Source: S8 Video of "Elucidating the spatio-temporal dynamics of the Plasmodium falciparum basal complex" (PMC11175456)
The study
The authors use live imaging and expansion microscopy of blood-stage Plasmodium falciparum to study the basal complex, a ring at the leading edge of the inner membrane complex (IMC) of each forming daughter cell (merozoite). Many daughters form inside one mother cell (schizont). The ring is predicted to be contractile.

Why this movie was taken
It is the drug-treated half of a pair; S7 Video is the DMSO control. Parasites were treated with 1 μM jasplakinolide, which stops actin filaments from depolymerising, before and during imaging (the caption says 4 hours before; the main text says immediately or 2 hours before). PfCINCH-mNeonGreen (green) marks the basal complex; PfIMC1c-mCherry (magenta) marks the IMC. Overlap can look white. Single merged panel, 3D rendering of confocal z-stacks taken every 20 min for about 13 h according to the caption; the printed clock ends at 14:06:16. Scale bar 1 μm; the viewpoint and zoom differ between the first and last frames.

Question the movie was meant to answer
What do the basal complex rings and the IMC do over time when actin filaments cannot disassemble?

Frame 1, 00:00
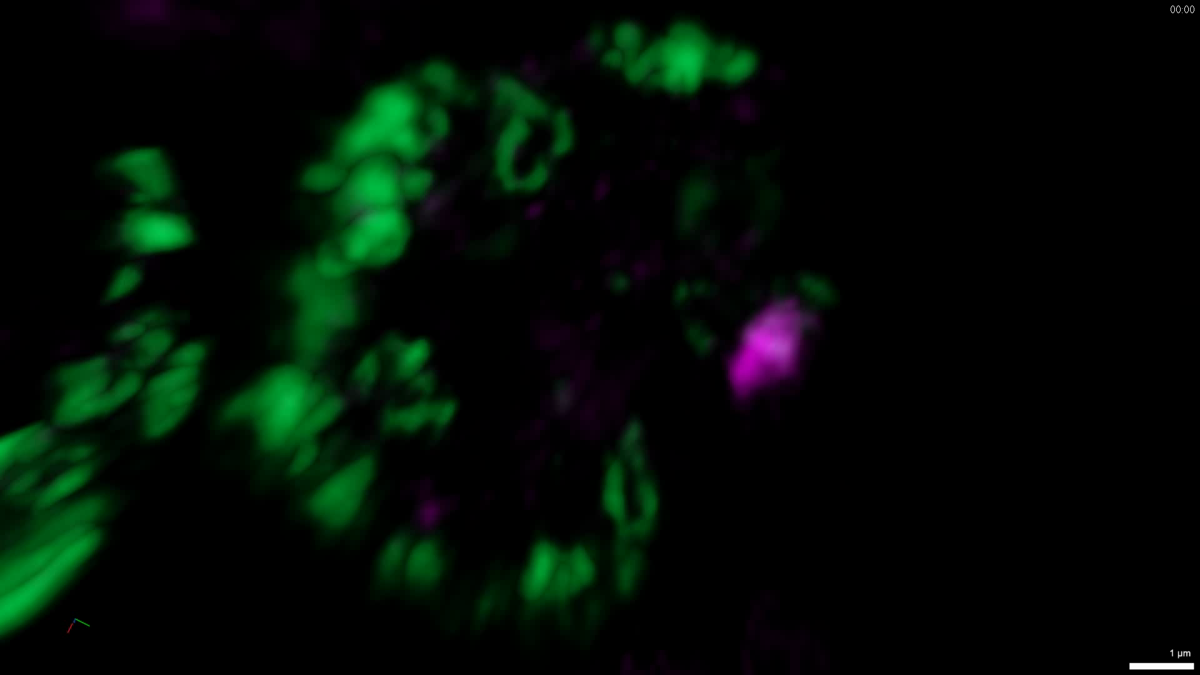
This is a *Plasmodium falciparum* schizont inside a red blood cell, dividing by segmentation: after several rounds of nuclear division in shared cytoplasm, many daughter merozoites are built at once beneath the mother's plasma membrane. Each daughter grows an IMC, a flattened membrane scaffold backed by alveolins such as PfIMC1c, from its apical end. A basal complex ring, marked here by PfCINCH, rides the IMC's leading edge. Earlier work shows that this ring widens as the daughter elongates, then narrows to separate it from the residual body. What drives the narrowing is unsettled. If it depends on actin turnover, jasplakinolide, which locks filaments in place, should stall the rings or leave daughters joined.

The daughters are already well into assembly. PfCINCH forms many separate structures around the schizont's periphery, with part of another schizont beside it. Those seen face-on are open rings about a micrometre or more across, and the bars and paired spots are probably rings seen edge-on. None has visibly closed to a dot, so most are probably expanding or near full width. PfIMC1c is faint and patchy, so daughter scaffolds cannot be traced yet. The one intense PfIMC1c-channel body lacks a clear ring and could be a displaced merozoite, debris or autofluorescence.

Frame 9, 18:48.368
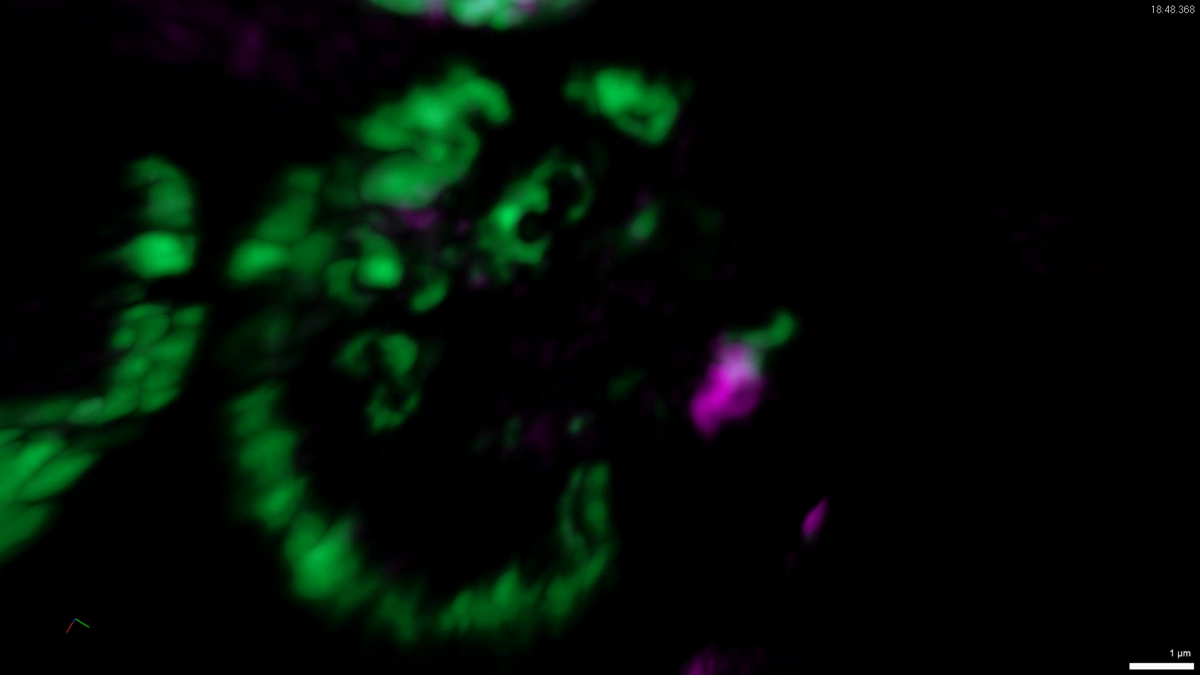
Over this first step of about 19 minutes, the daughters keep wide PfCINCH rings and crowd together, with no sign of constriction. Face-on rings still have open centres and stay about a micrometre or more across, while those along the schizont's lower edge, separate before, now abut in an almost unbroken row. Widening as the IMC edges advance toward the interior would press neighbouring rings together. However, the rings have also changed position, so the schizont may have turned or shifted and brought other rings into view; I cannot match every ring across the gap. The neighbouring schizont's rings look similarly packed, which fits a shared late-expansion stage.

Jasplakinolide's effect cannot be judged yet, because constriction may simply not be due. PfIMC1c remains too faint to trace daughter scaffolds. The intense PfIMC1c body now has PfCINCH clearly at one end, hinted at earlier, so a displaced daughter or merozoite becomes somewhat more likely than debris.

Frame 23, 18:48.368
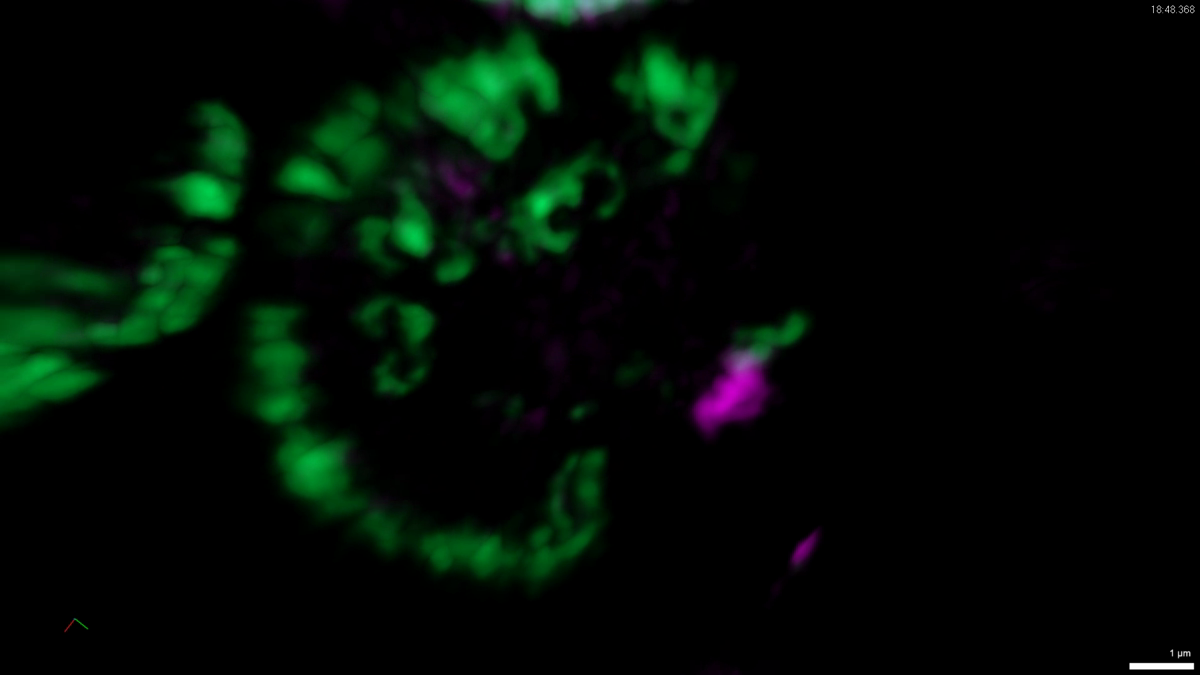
The parasites have had no time to change here: the clock stays at 18:48.368 while the rendered volume turns, so every shift is the same schizont seen from a new angle. The daughters' PfCINCH rings therefore tell us about arrangement, not dynamics. Several keep open centres as the view tilts, including one near the schizont's upper margin whose hole is now clearer, which supports wide, unconstricted rings. Neighbouring daughters' rings still lie close together around the periphery, although stacking along the line of sight may exaggerate their contact.

This weakens my earlier suggestion that the rings had crowded together by widening, since a turning view could also have produced that change.

The intense PfIMC1c body keeps PfCINCH at the same end through the turn, so the two are probably truly adjacent, as expected for a displaced daughter with a basal ring. Nothing here tests jasplakinolide's effect.

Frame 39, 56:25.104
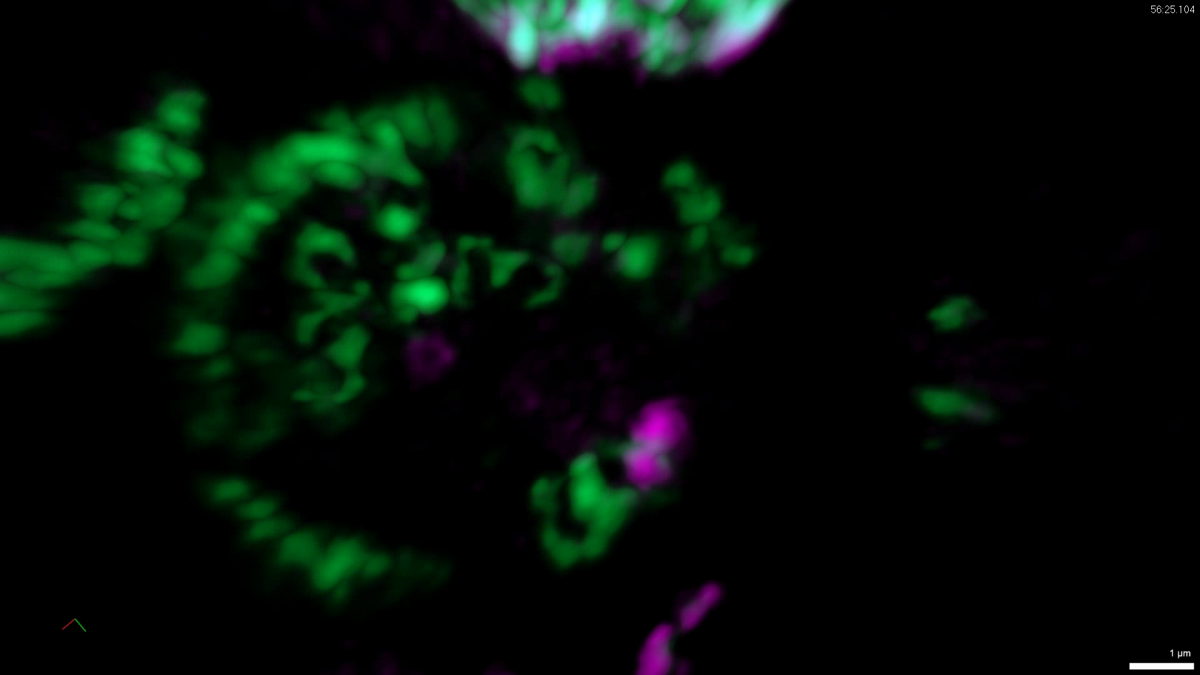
Across two time steps, about 38 minutes in all, the daughters' PfCINCH rings rearrange but stay mostly wide, so the schizont shows no general move into constriction. At about 37 minutes, rings near its lower and upper margins stand clearly apart with open centres, and by 56 minutes several are still open while those on one flank line up as stacked bars, probably rings seen edge-on. Some look C-shaped or angular, which could be tilt, uneven PfCINCH or real distortion. A few compact bright spots lie among them. These could be overlapping, fragmented or collapsed rings, but I cannot trace one closing from an open ring. Without the control's timing, this is not yet a jasplakinolide stall.

The intense PfIMC1c body has different PfCINCH neighbours at each time point and now abuts a wide ring-like cluster, so my displaced-daughter reading is weaker. A neighbouring parasite coming into view carries both markers strongly, so the study schizont's faint PfIMC1c may reflect low expression or an earlier stage.

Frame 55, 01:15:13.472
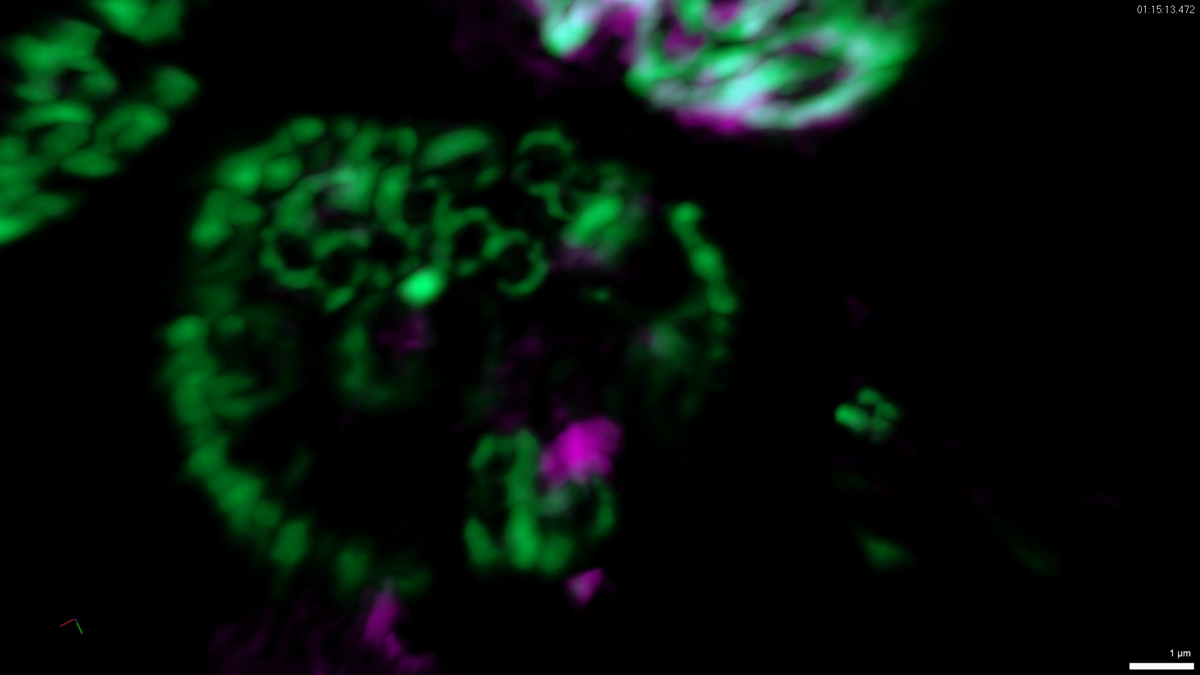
The daughters still hold their basal rings open at 75 minutes, and nothing suggests the schizont has begun to constrict them. The viewpoint turned slowly while the clock stood still and the PfCINCH pattern stayed the same. The rearrangement comes only with the new time point, so the parasite moved or reorganised within about 19 minutes. A patch of rings now lies face-on, close-packed and with clear holes, each roughly 0.8–1 µm across, much like the measurable rings before. More rings line the periphery edge-on, leaving the interior, probably the shared cytoplasm, largely free of PfCINCH.

Many rings look rounder than the earlier C-shaped and angular ones, so those shapes were probably tilt or passing deformation rather than permanent damage, though I cannot match rings individually. One compact PfCINCH spot persists beside them; it could be overlapping rings, an aggregate or a collapsed ring. The intense PfIMC1c body still abuts a ring cluster, so that association has lasted one step. Open rings remain compatible with normal expansion, so a jasplakinolide block is still unproven.

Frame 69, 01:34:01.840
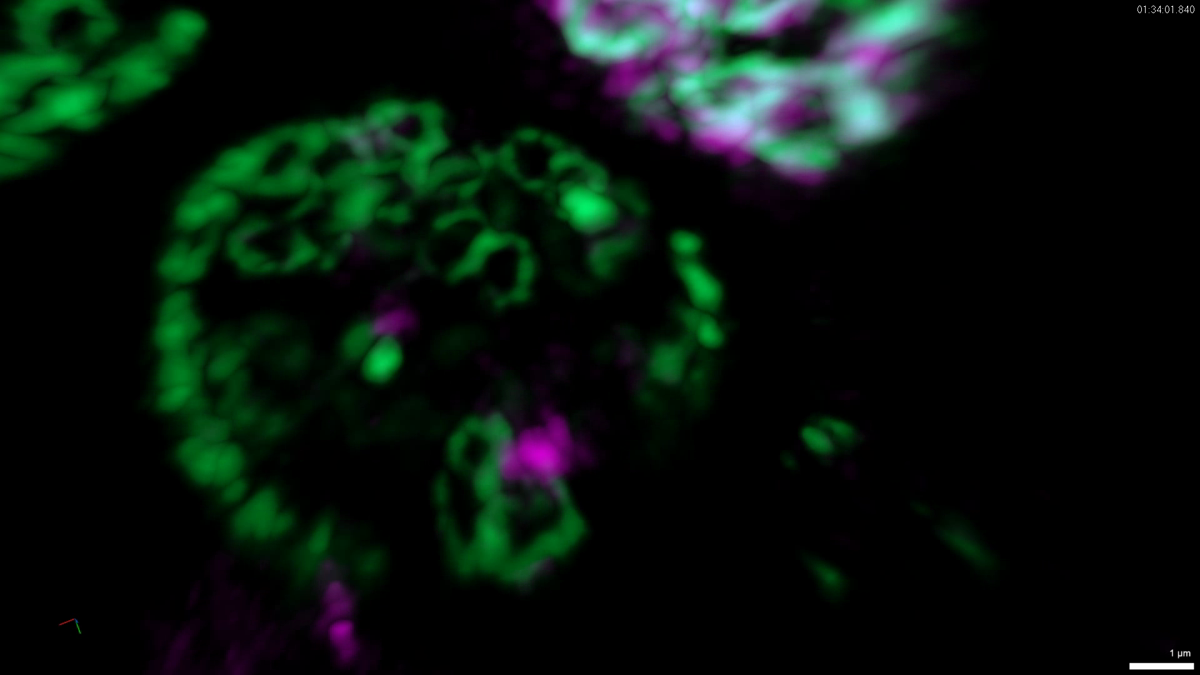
The daughters keep their basal rings open at 94 minutes, so the schizont still shows no coordinated constriction. The viewpoint turned only slightly while the clock stood still, and most of the change came with the new time point. Fewer rings now lie face-on, and those that do look larger and less round: one opening is still about a micrometre across, and others are elongated or angular. Continued widening among tightly packed daughters could deform rings this way, but so could tilt or overlap.

The cluster beside the intense PfIMC1c body has changed from bar-like bands to a small ring next to a wide angular outline nearly 2 µm across. That is large for one daughter's ring, so it may be several rings superimposed. The association with the body has now lasted two steps.

Two compact PfCINCH spots are bright, one inside the schizont and one near its margin. The inner spot now lies on the opposite side of a faint PfIMC1c patch, so my view that one spot persists is uncertain. Neither can be traced to a closing ring.

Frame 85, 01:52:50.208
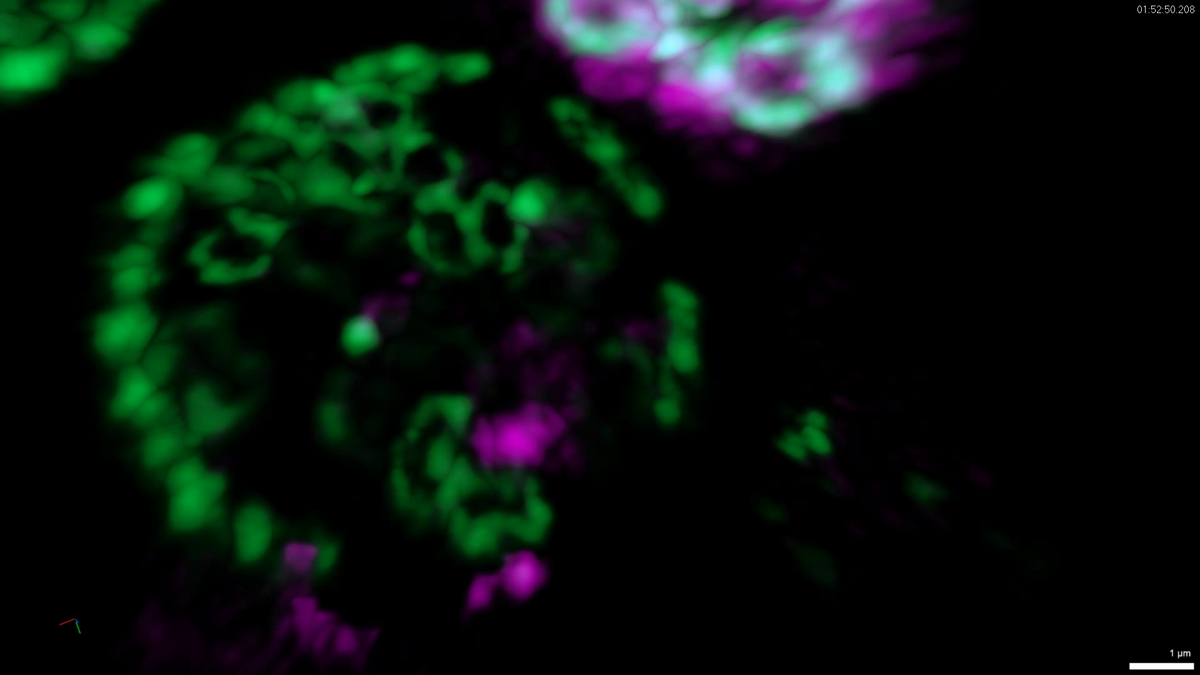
The daughters still keep their basal rings open at 113 minutes, so constriction has not begun in any coordinated way. The view was nearly fixed until the clock advanced, so the rearrangement belongs to the parasite. Face-on rings remain a little over a micrometre across. Edge-on rings along the periphery now form rows separated by clear gaps, and the schizont looks slightly broader. That could mean the daughters are less crowded, or that the cell has settled or turned.

Beside the intense PfIMC1c body, the wide angular outline now reads as an elongated ring and a C-shaped one, which supports overlapping rings.

Both compact PfCINCH spots probably persist: one keeps its faint PfIMC1c patch and the other still adjoins open rings. Their persistence makes stable aggregates or already collapsed rings more likely than chance overlap, but I saw neither form. The strongly labelled neighbour also shows wide open rings with PfIMC1c around and within them, so it too is unconstricted. Jasplakinolide's effect remains untested without the control's timing.

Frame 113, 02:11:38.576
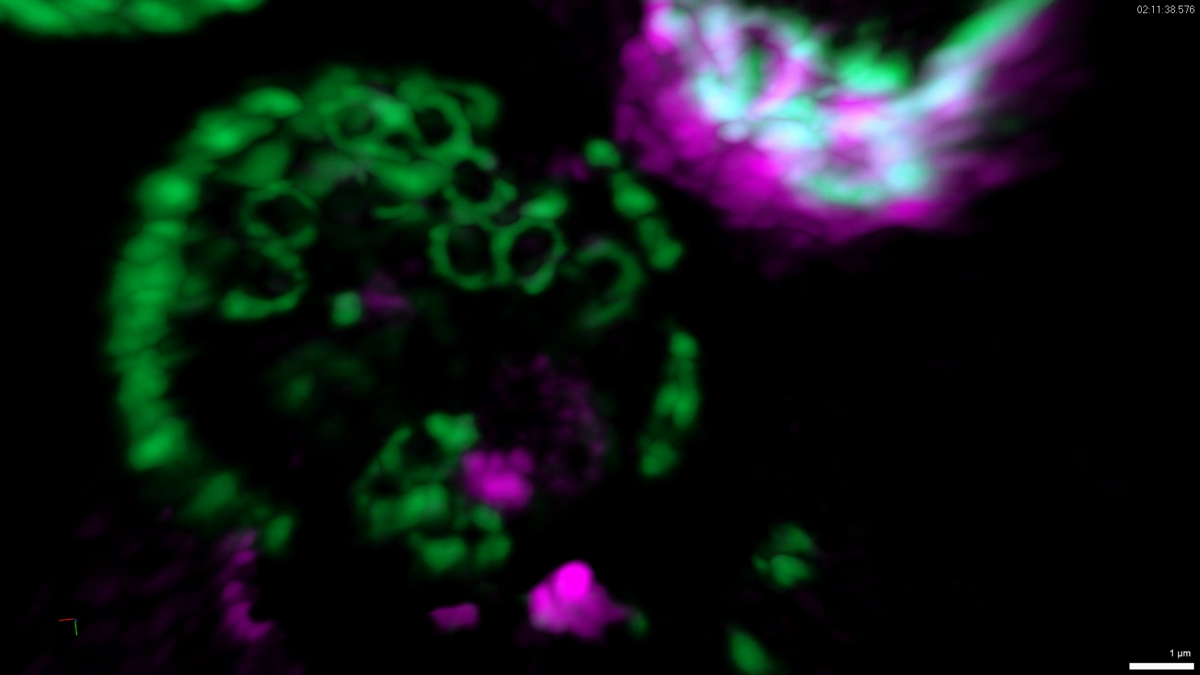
The daughters still hold their basal rings open at 131 minutes, now with the clearest circular outlines so far. At least six face-on rings have distinct dark centres and measure about 1 µm across, so there has been no measurable narrowing since the earlier time points. Several that looked elongated or angular are now nearly round, which again favours tilt or reversible deformation over lasting damage. Along one flank, the edge-on rings that had been separated now form an almost continuous band, so my suggestion of reduced crowding has not held up and was probably orientation.

The compact PfCINCH spot near the margin has become a duller, flatter patch, and the inner one is dimmer but keeps its PfIMC1c neighbour. This weakens the stable-aggregate reading, at least for the marginal spot. Beside the intense PfIMC1c body, the ring cluster is now lumpy with small gaps; overlapping, tilted rings explain this as well as local collapse does. The strongly labelled neighbour still has an open ring. The lack of constriction could be normal timing or jasplakinolide.

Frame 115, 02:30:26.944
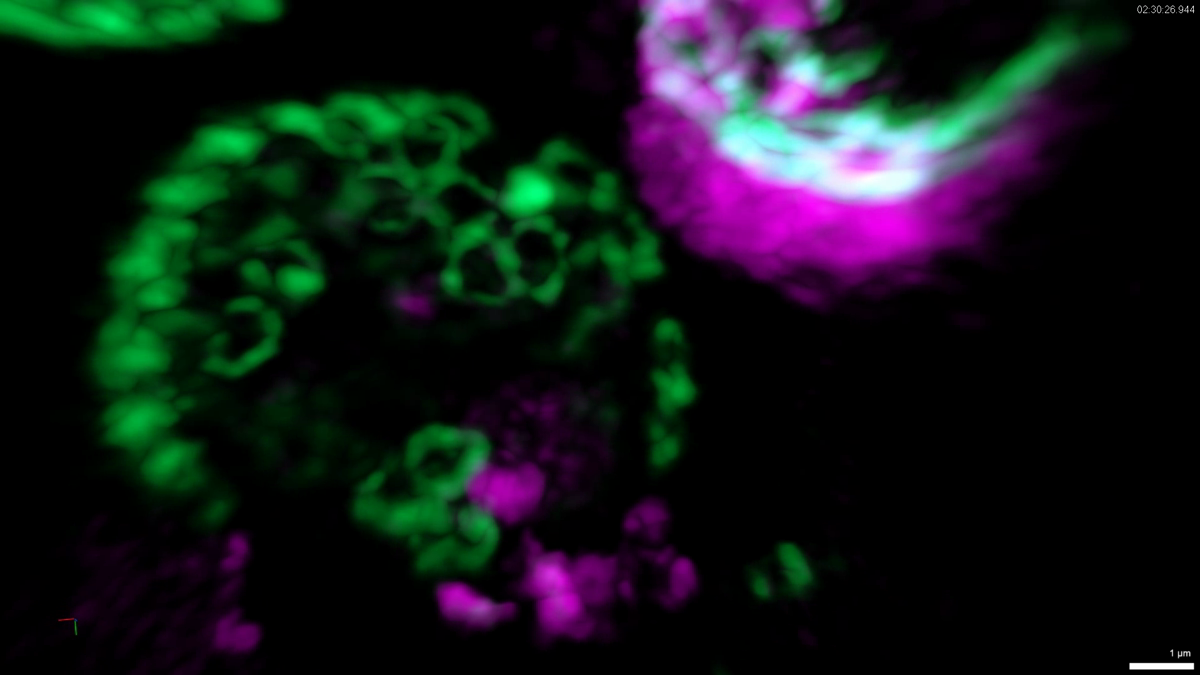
The daughters still hold their basal rings open at 150 minutes, with face-on rings about 1 µm across, some slightly angular. Beside the intense PfIMC1c body, the lumpy cluster now includes a clearly open ring, favouring tilt and overlap over local collapse. The compact PfCINCH spot near the margin is bright again beside the same pair of open rings it adjoined at 1:53, so its dimming at 2:11 was a passing change and a stable aggregate becomes likelier again. The inner spot no longer sits beside its PfIMC1c patch; a compact body against an open ring nearby could be the same spot displaced. I have seen neither form from a closing ring.

The strongly labelled neighbour shows the daughters' layout best: PfCINCH forms a curved band on the inner side of a PfIMC1c layer now over 1 µm deep, as expected if basal rings lead the IMC inward. The layer was thinner before, so the IMC may have lengthened, but a turn to side view would look similar.

Several PfIMC1c lumps now lie below the schizont without PfCINCH, making debris or autofluorescence likelier for them than displaced daughters.

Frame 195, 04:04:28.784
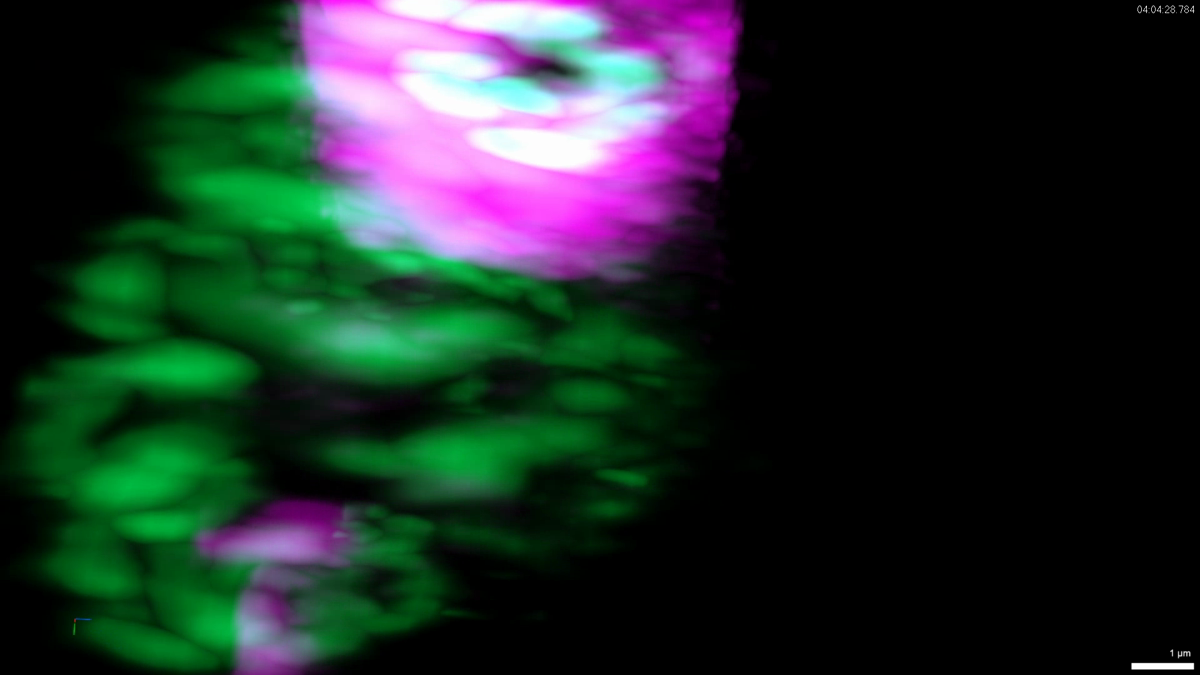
The study schizont's basal rings stay open and widen slowly through 3:45, while the strongly labelled neighbour moves ahead. One ring of a pair that keeps its place grows from about 1.0 µm rim to rim at 2:30 to nearly 1.2 µm at 3:45 while the viewpoint changes little, the first expansion I can probably follow in a single daughter. The neighbour's PfIMC1c layer brightens steadily and deepens to roughly 2 µm behind the PfCINCH band, which strengthens the reading that its daughters are lengthening their IMC, although orientation still contributes.

One ring on the neighbour's flank is plainly open at 2:49, has a smaller centre by 3:08, and is a compact body without a visible hole by 3:26 and 3:45. Its other rings also turn into filled patches. This is the first candidate for constriction despite jasplakinolide, but a tilting ring or brighter, merging signal could look similar.

In the study schizont, the bright compact PfCINCH spot stays beside the same rings until 3:26; at 3:45 a dimmer spot lies on their other side, so it may have moved or faded, and no ring closes into it. At 4:04 the volume is seen from the side, where poor axial resolution stretches rings into bars, so their shapes say nothing about closure.

